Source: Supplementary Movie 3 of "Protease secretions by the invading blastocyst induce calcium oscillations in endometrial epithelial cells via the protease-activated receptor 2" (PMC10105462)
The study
The authors ask how the epithelium lining the uterus senses proteases such as trypsin released by the blastocyst, using calcium imaging of mouse and human endometrial cells and of excised mouse uterus.

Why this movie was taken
It belongs to a set filmed on uterine pieces from non-pregnant mice, incubated separately with trypsin, a PAR2 receptor agonist (2-furoyl-LIGRLO-NH2) or standard bath solution; another movie omits external calcium. This one is probably bath solution only. Each uterine horn was opened lengthwise, cut in half and fixed with its inner lining towards the objective. The calcium sensor GCaMP3 (green, brighter when calcium rises) is present in all tissues expressing the progesterone receptor, including uterine epithelium. Spinning-disk microscope, 10x objective. Single panel. Images were aligned for movement; black strips at the edges may come from this. No clock or scale bar is seen in the two frames checked; frame interval and scale are not stated.

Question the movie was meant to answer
What does the calcium signal in the uterine tissue do over time in this condition, and where?

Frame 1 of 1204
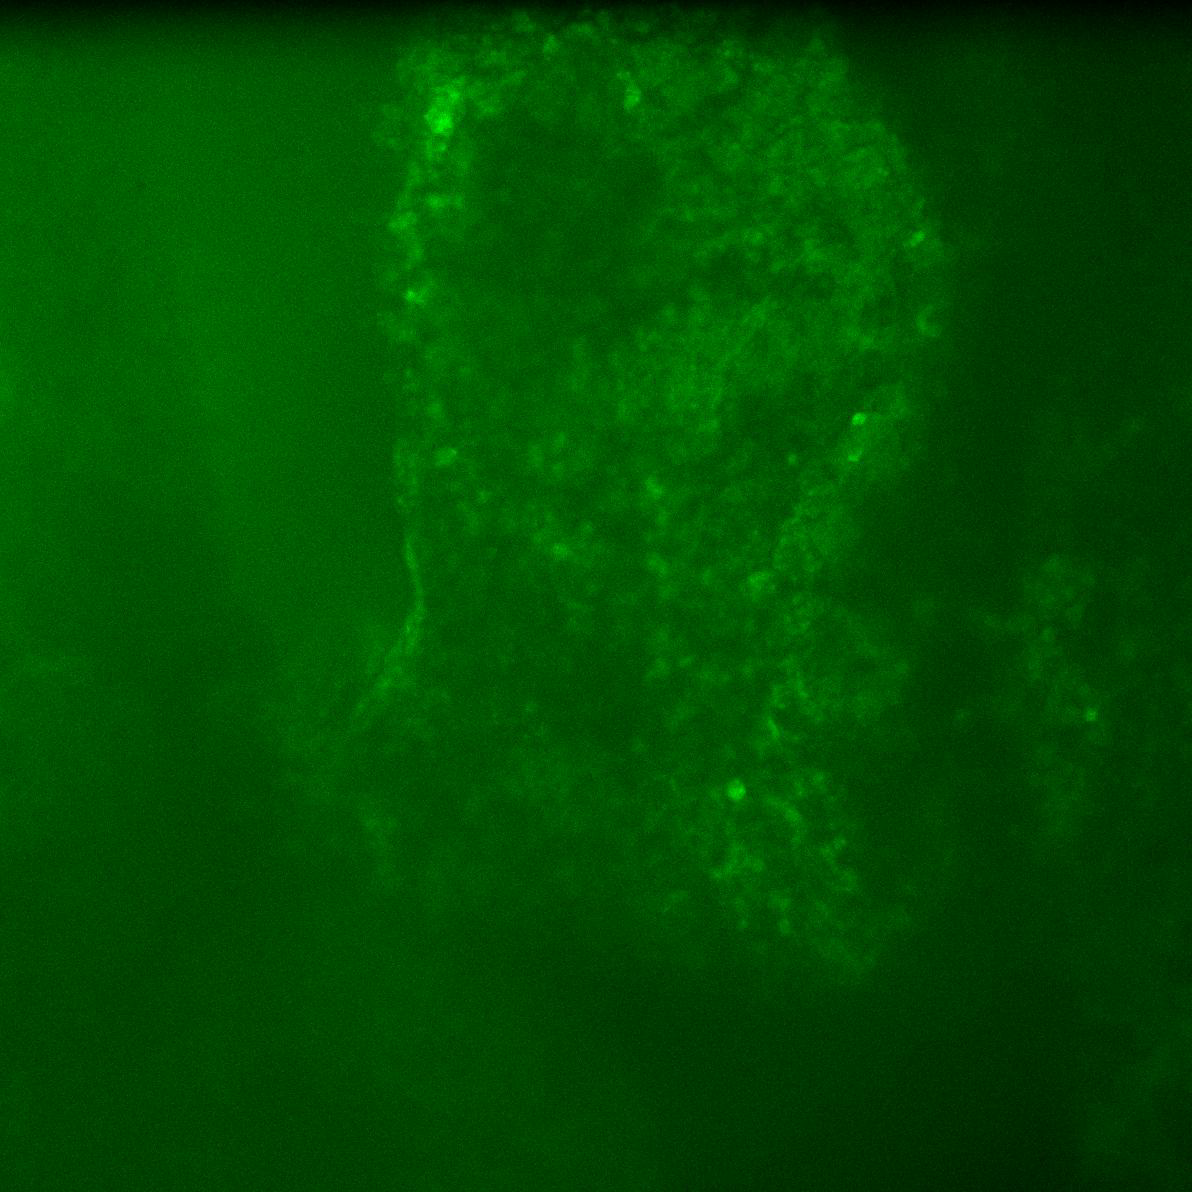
Few cells in the inner lining of the mouse uterus, a single-layered luminal epithelium folded over stroma with smooth muscle beneath, stand out with a strong GCaMP3 signal. The sensor is dim and grainy across the raised fold of mucosa that lies in focus, probably because most cells rest at low calcium, with scattered cell-sized spots along its edges and lower end. Those cells could hold high calcium, perhaps after being injured when the horn was cut open, or simply carry more sensor; one frame cannot separate these. The diffuse glow beside the fold is probably sensor in tissue out of focus, so it says little about calcium there.

In human uterine epithelial cells, trypsin acts through PAR2 to release stored calcium, and store-operated entry then sustains oscillations or a plateau (PMC8381647). This would let the epithelium sense proteases from a blastocyst. With probably only bath solution here, no protease is supplied, so the movie should test what the tissue does unprompted: stay quiet, flicker in single cells (irregular spontaneous activity was sometimes seen in those primary human cells before trypsin), or generate spreading waves. Because the progesterone receptor is also expressed in stroma and muscle, later signals need not all be epithelial.

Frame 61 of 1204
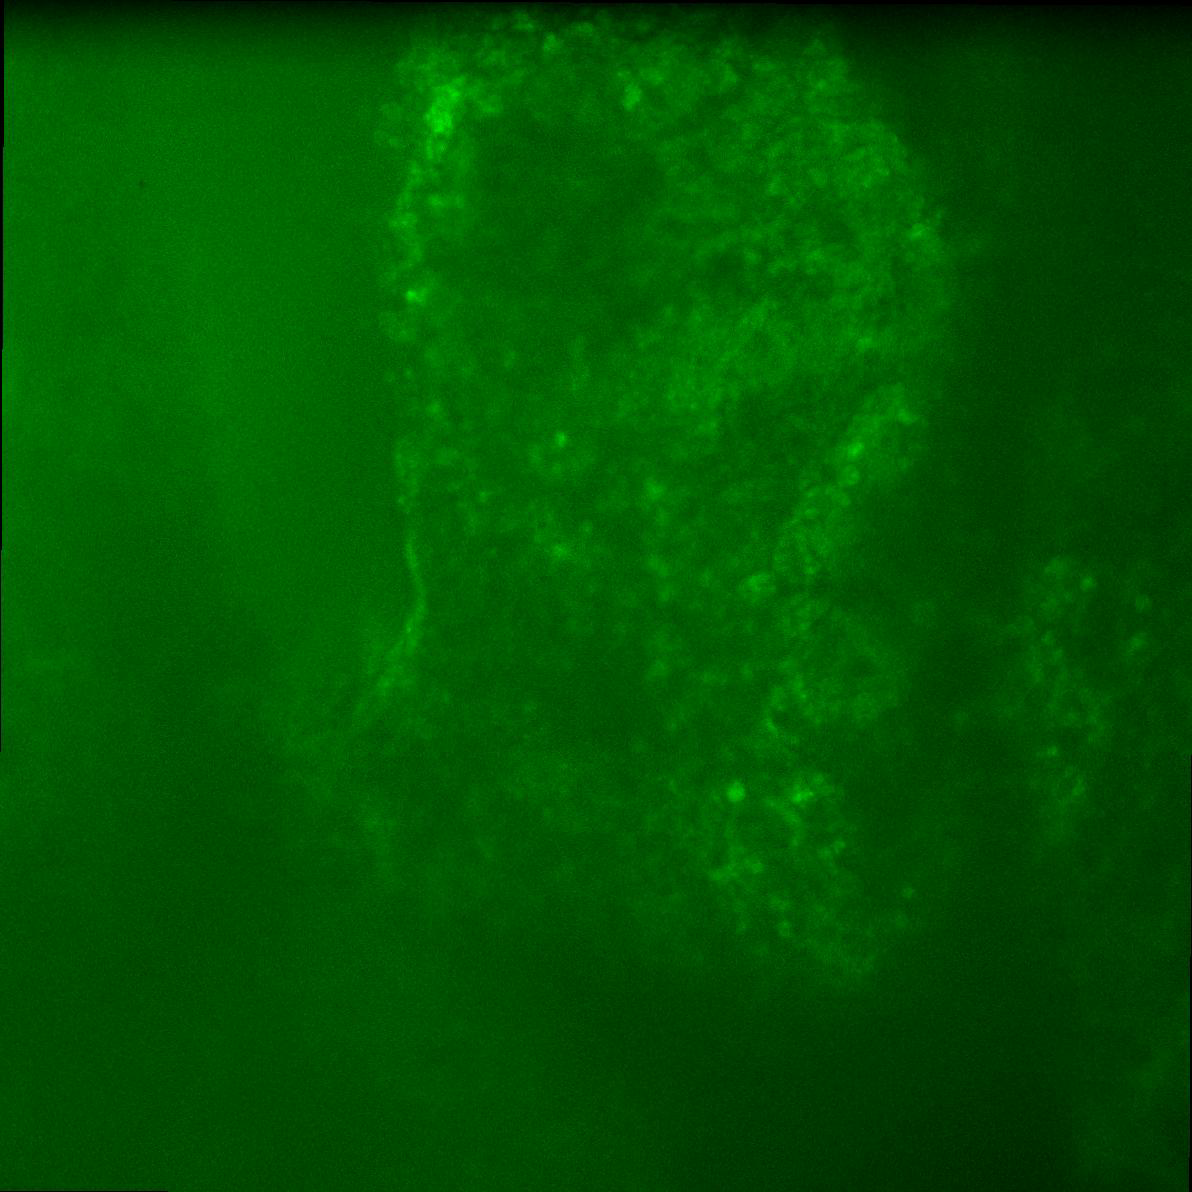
Individual cells and small clusters in the lining are raising and lowering calcium at different times, while most of the mucosa stays dim. On the oblique ridge at one side of the fold, the two cells that began bright fade within about 20 frames, neighbours flash briefly, and a spot close to one of the first is now bright. In the cluster at the fold's lower end, a cell with branched processes peaks near frame 37, and an adjoining site lights about 20 frames later as it fades, so calcium may pass between close neighbours there (a guess). One cell inside the fold has already fired more than once, and the neighbouring patch of tissue lights different cells in turn. No front crosses between these sites, so the activity is local and unsynchronised.

The branched outline suggests a stromal cell rather than epithelium. The round cell at the lower end and the group at the upper edge stay bright, each dimmed by roughly a fifth, fitting more sensor or lasting calcium elevation, perhaps from injury. If only bath is present, the transients need no added protease; brief IP3-driven store release, perhaps triggered by ATP from cut tissue, is a guess.

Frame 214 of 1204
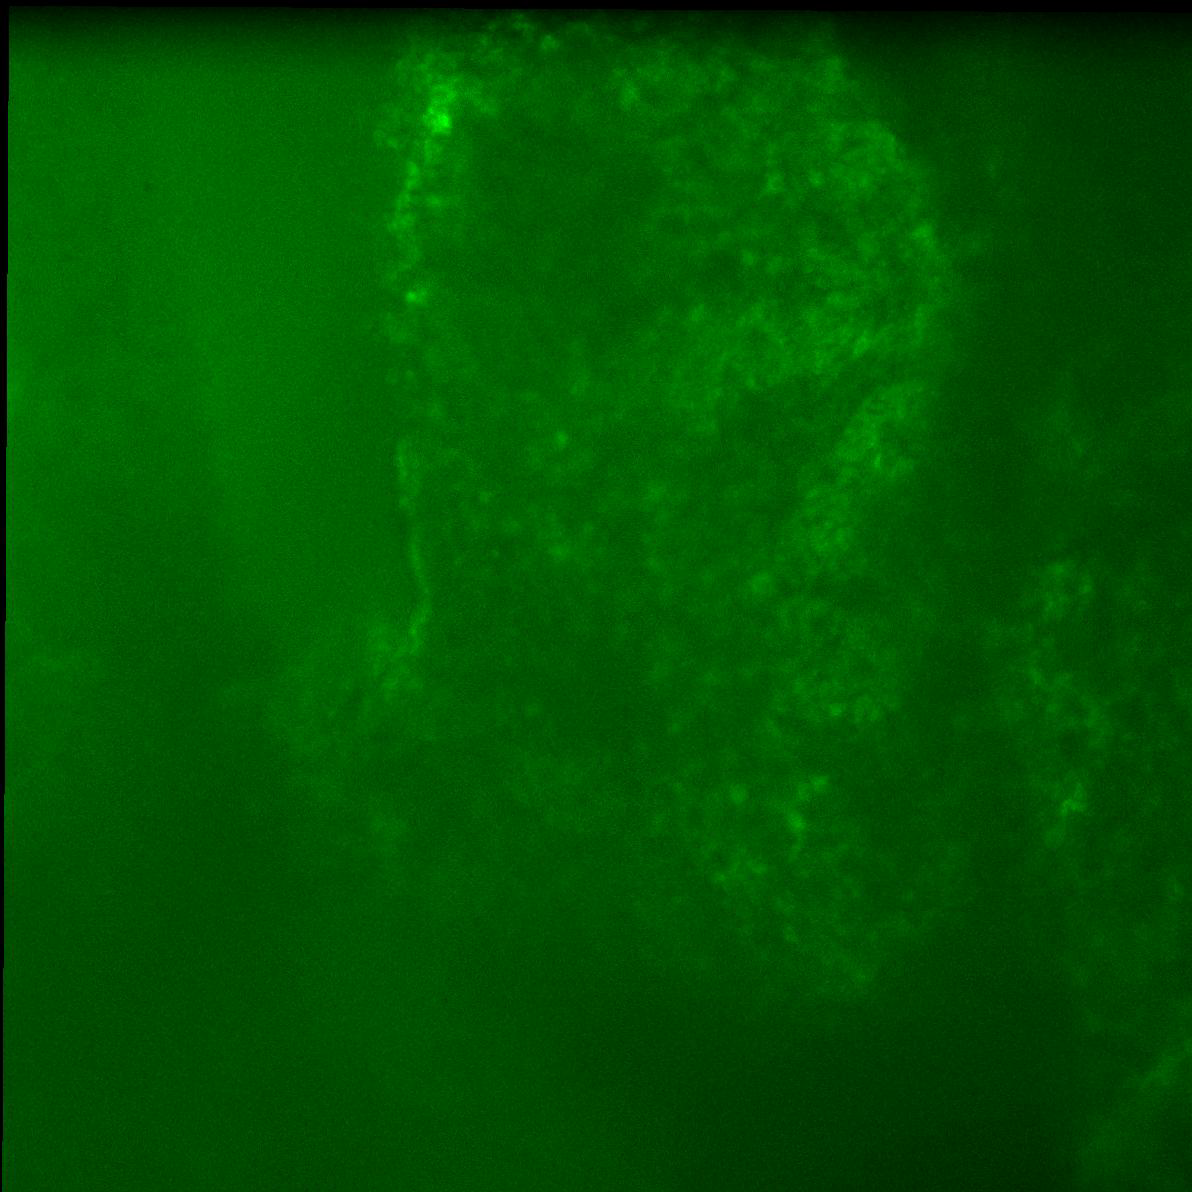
Single cells and small groups keep firing brief calcium rises in turn, typically lasting about 18 frames at half height, with no wave recruiting the lining. An elongated cell between the oblique ridge and the lower cluster flashes twice about 30 frames apart, while its neighbours do not follow. The ridge is busy, but its rises hop between separate cells without order rather than lifting the ridge together. In the neighbouring patch, a cell at the outer edge fires early and the lower group peaks near frame 199, its second firing after one near frame 25. The lower cluster fires again at about the same time, two adjoining cells together; the dim tissue between cluster and patch makes coincidence likelier than spread. One cell beside the upper-edge group also flashes alone.

Strong rises are about half as frequent as in the first 60 frames, perhaps because a response to cutting is subsiding, though fine detail is softening too. The round cell at the lower end has dimmed smoothly to below half its earlier signal, unlike a flash, which fits slow calcium recovery or loss of focus. The upper-edge group is brightening again, so its calcium probably varies as well.

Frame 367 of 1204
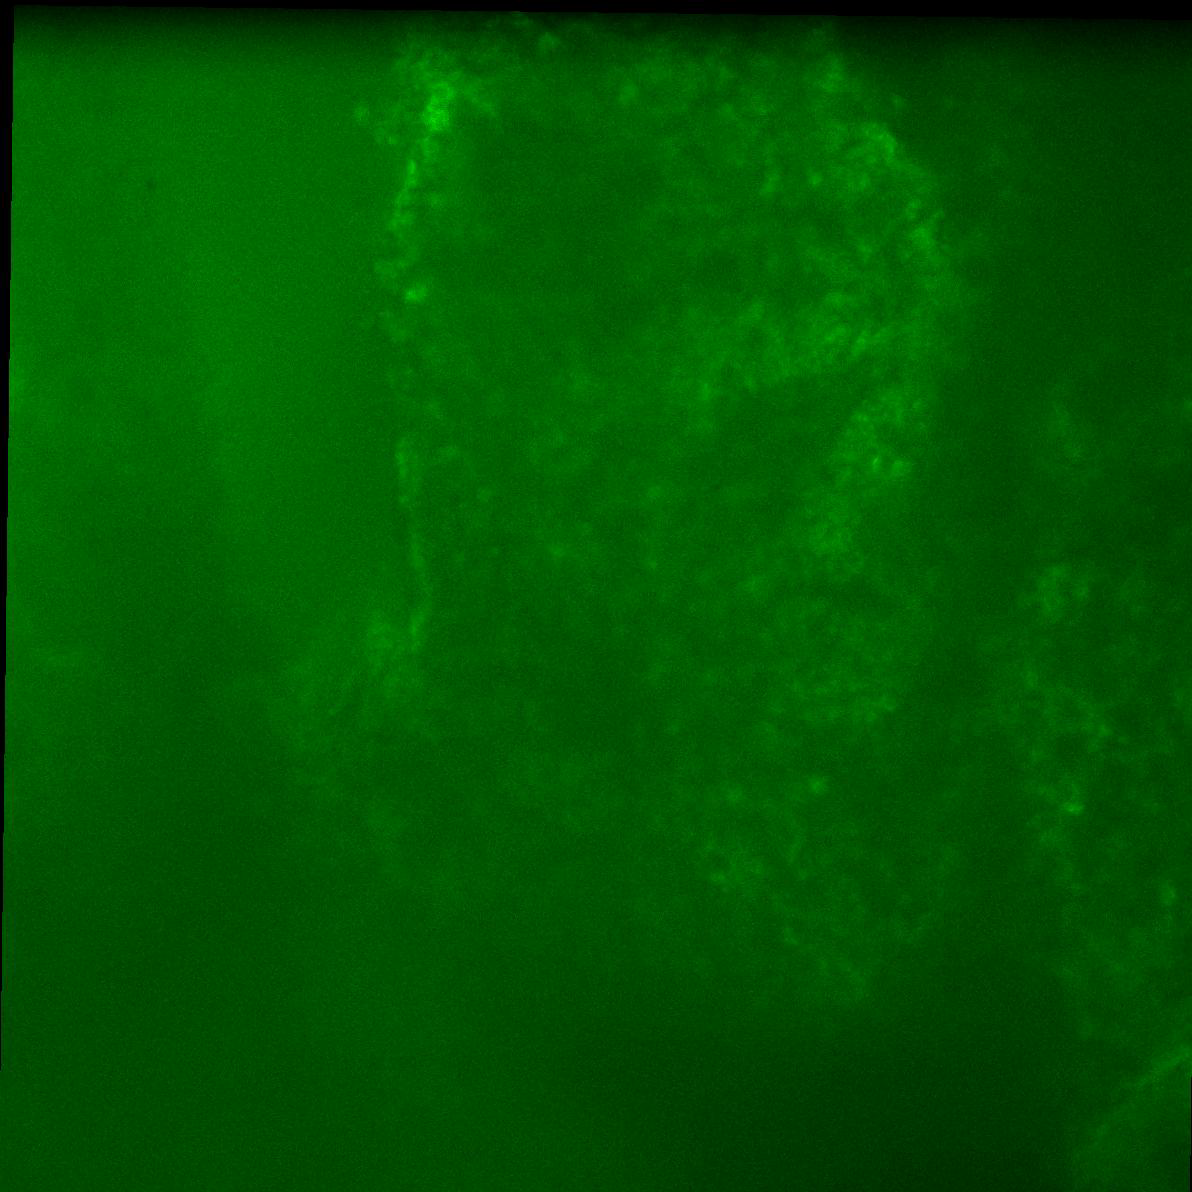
Calcium firing in the lining stays brief, local and out of step, but some sites now show their own rhythm. The lower group in the neighbouring patch, past its last peak when the interval began, fades and peaks again just before the end, about 165 frames after that peak and close to its previous interval of about 175. Elsewhere in the patch, a cell higher up, one at the outer edge and then a small inner group rise and subside. A margin site on the fold's opposite side refires about 130 frames after its last rise, and that margin is the busiest part of the fold. Such regular return suggests refilling of internal stores sets the pace, probably between IP3-driven releases.

The lower cluster falls back early, leaving one small round cell moderately bright, which fits higher sensor content or raised calcium. A few cells just above it brighten at about the same time as the patch's inner group, but no front links them. The upper-edge group holds a raised signal until about frame 290 and then falls below its starting level, so it is not steadily bright. A cell beside it flashes late and has already faded. Widespread recruitment is still absent.

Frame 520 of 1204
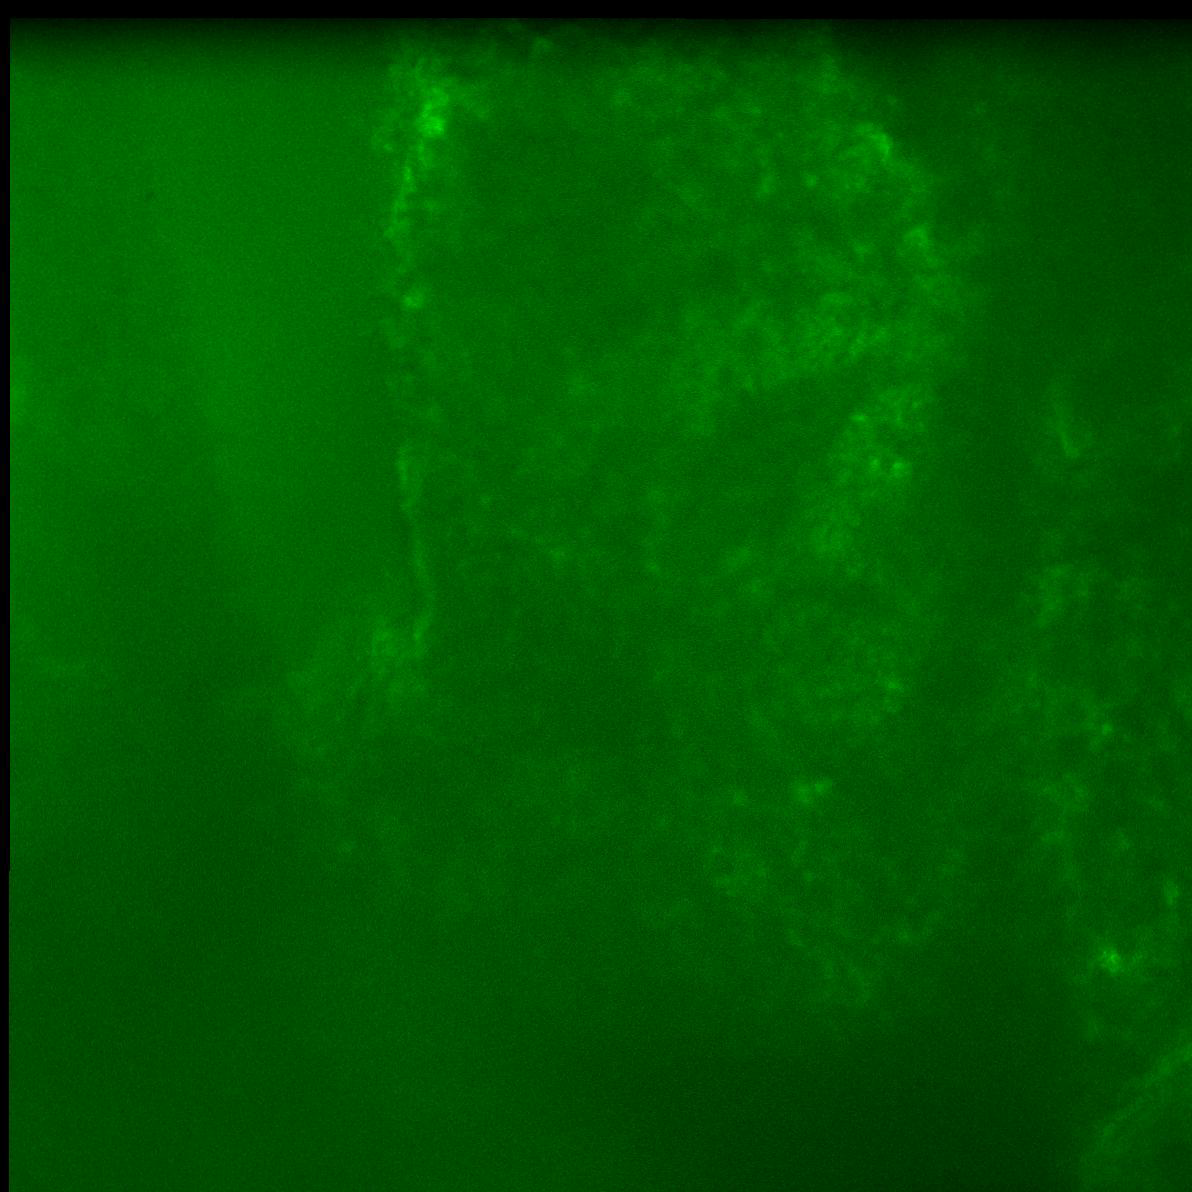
Unprompted calcium firing carries on in single cells and small groups, each at its own pace, without recruiting the lining. In the neighbouring patch, the outer-edge cell fires again near frame 412, about 160 frames after its last rise, and the lower group refires near frame 502, about 140 after its last. A group further down then becomes strongly bright near frame 511. That follows the lower group closely, but the lower group has kept its own interval and the tissue between stays dim, so independent firing fits better than a wave.

The lower cluster also refires, near frame 409: the small round cell and its adjoining neighbour rise together and fall back to their earlier level, so that cell carries brief rises on top of a raised baseline. Their repeated pairing suggests close neighbours can be coupled, by gap junctions or ATP (a guess). A solitary cell above the cluster also rises and falls while its neighbours stay dim, which favours a cell-autonomous trigger, probably IP3-driven store release. A cell beside the upper-edge group flashes near frame 442. The ridge is quieter than before but keeps its paired bright cells.

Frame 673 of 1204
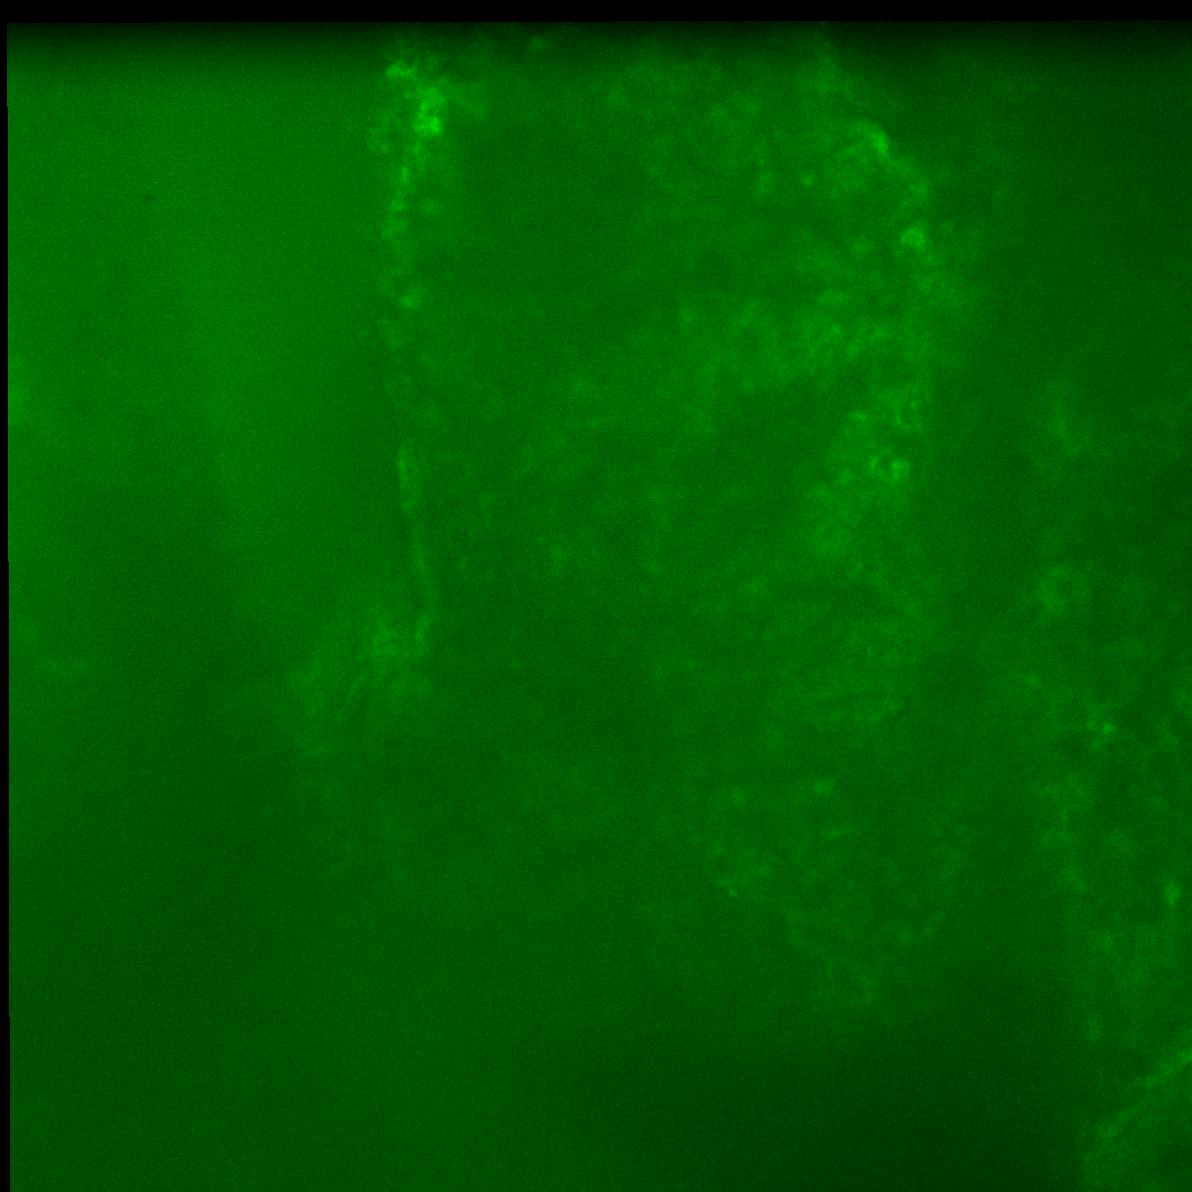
The lining keeps firing local calcium rises at much the same rate as in the previous interval. The strongly bright group low in the neighbouring patch is dark again by about frame 550. The lower fold then becomes the busier place, with several cells there rising and fading one after another between about frames 520 and 610, without an ordered advance. In the patch, the outer-edge cell fires near frame 577, and the lower group fires again near frame 655, about 150 frames after its last rise, so its rhythm persists. On the fold's opposite upper margin, one cell rises strongly near frame 610 and is back to baseline some 30 frames later.

Two adjoining cells on the oblique ridge, just below the bright pair, rise together near frame 652 and fall together. Coupling through gap junctions or shared ATP would explain that, but it stays a guess, and it reaches no further than the two. A site beside the upper-edge group is bright again near the end, about 225 frames after its last large flash. Each rise ends within a few tens of frames, as expected if released calcium is quickly pumped back into stores or out of the cell.

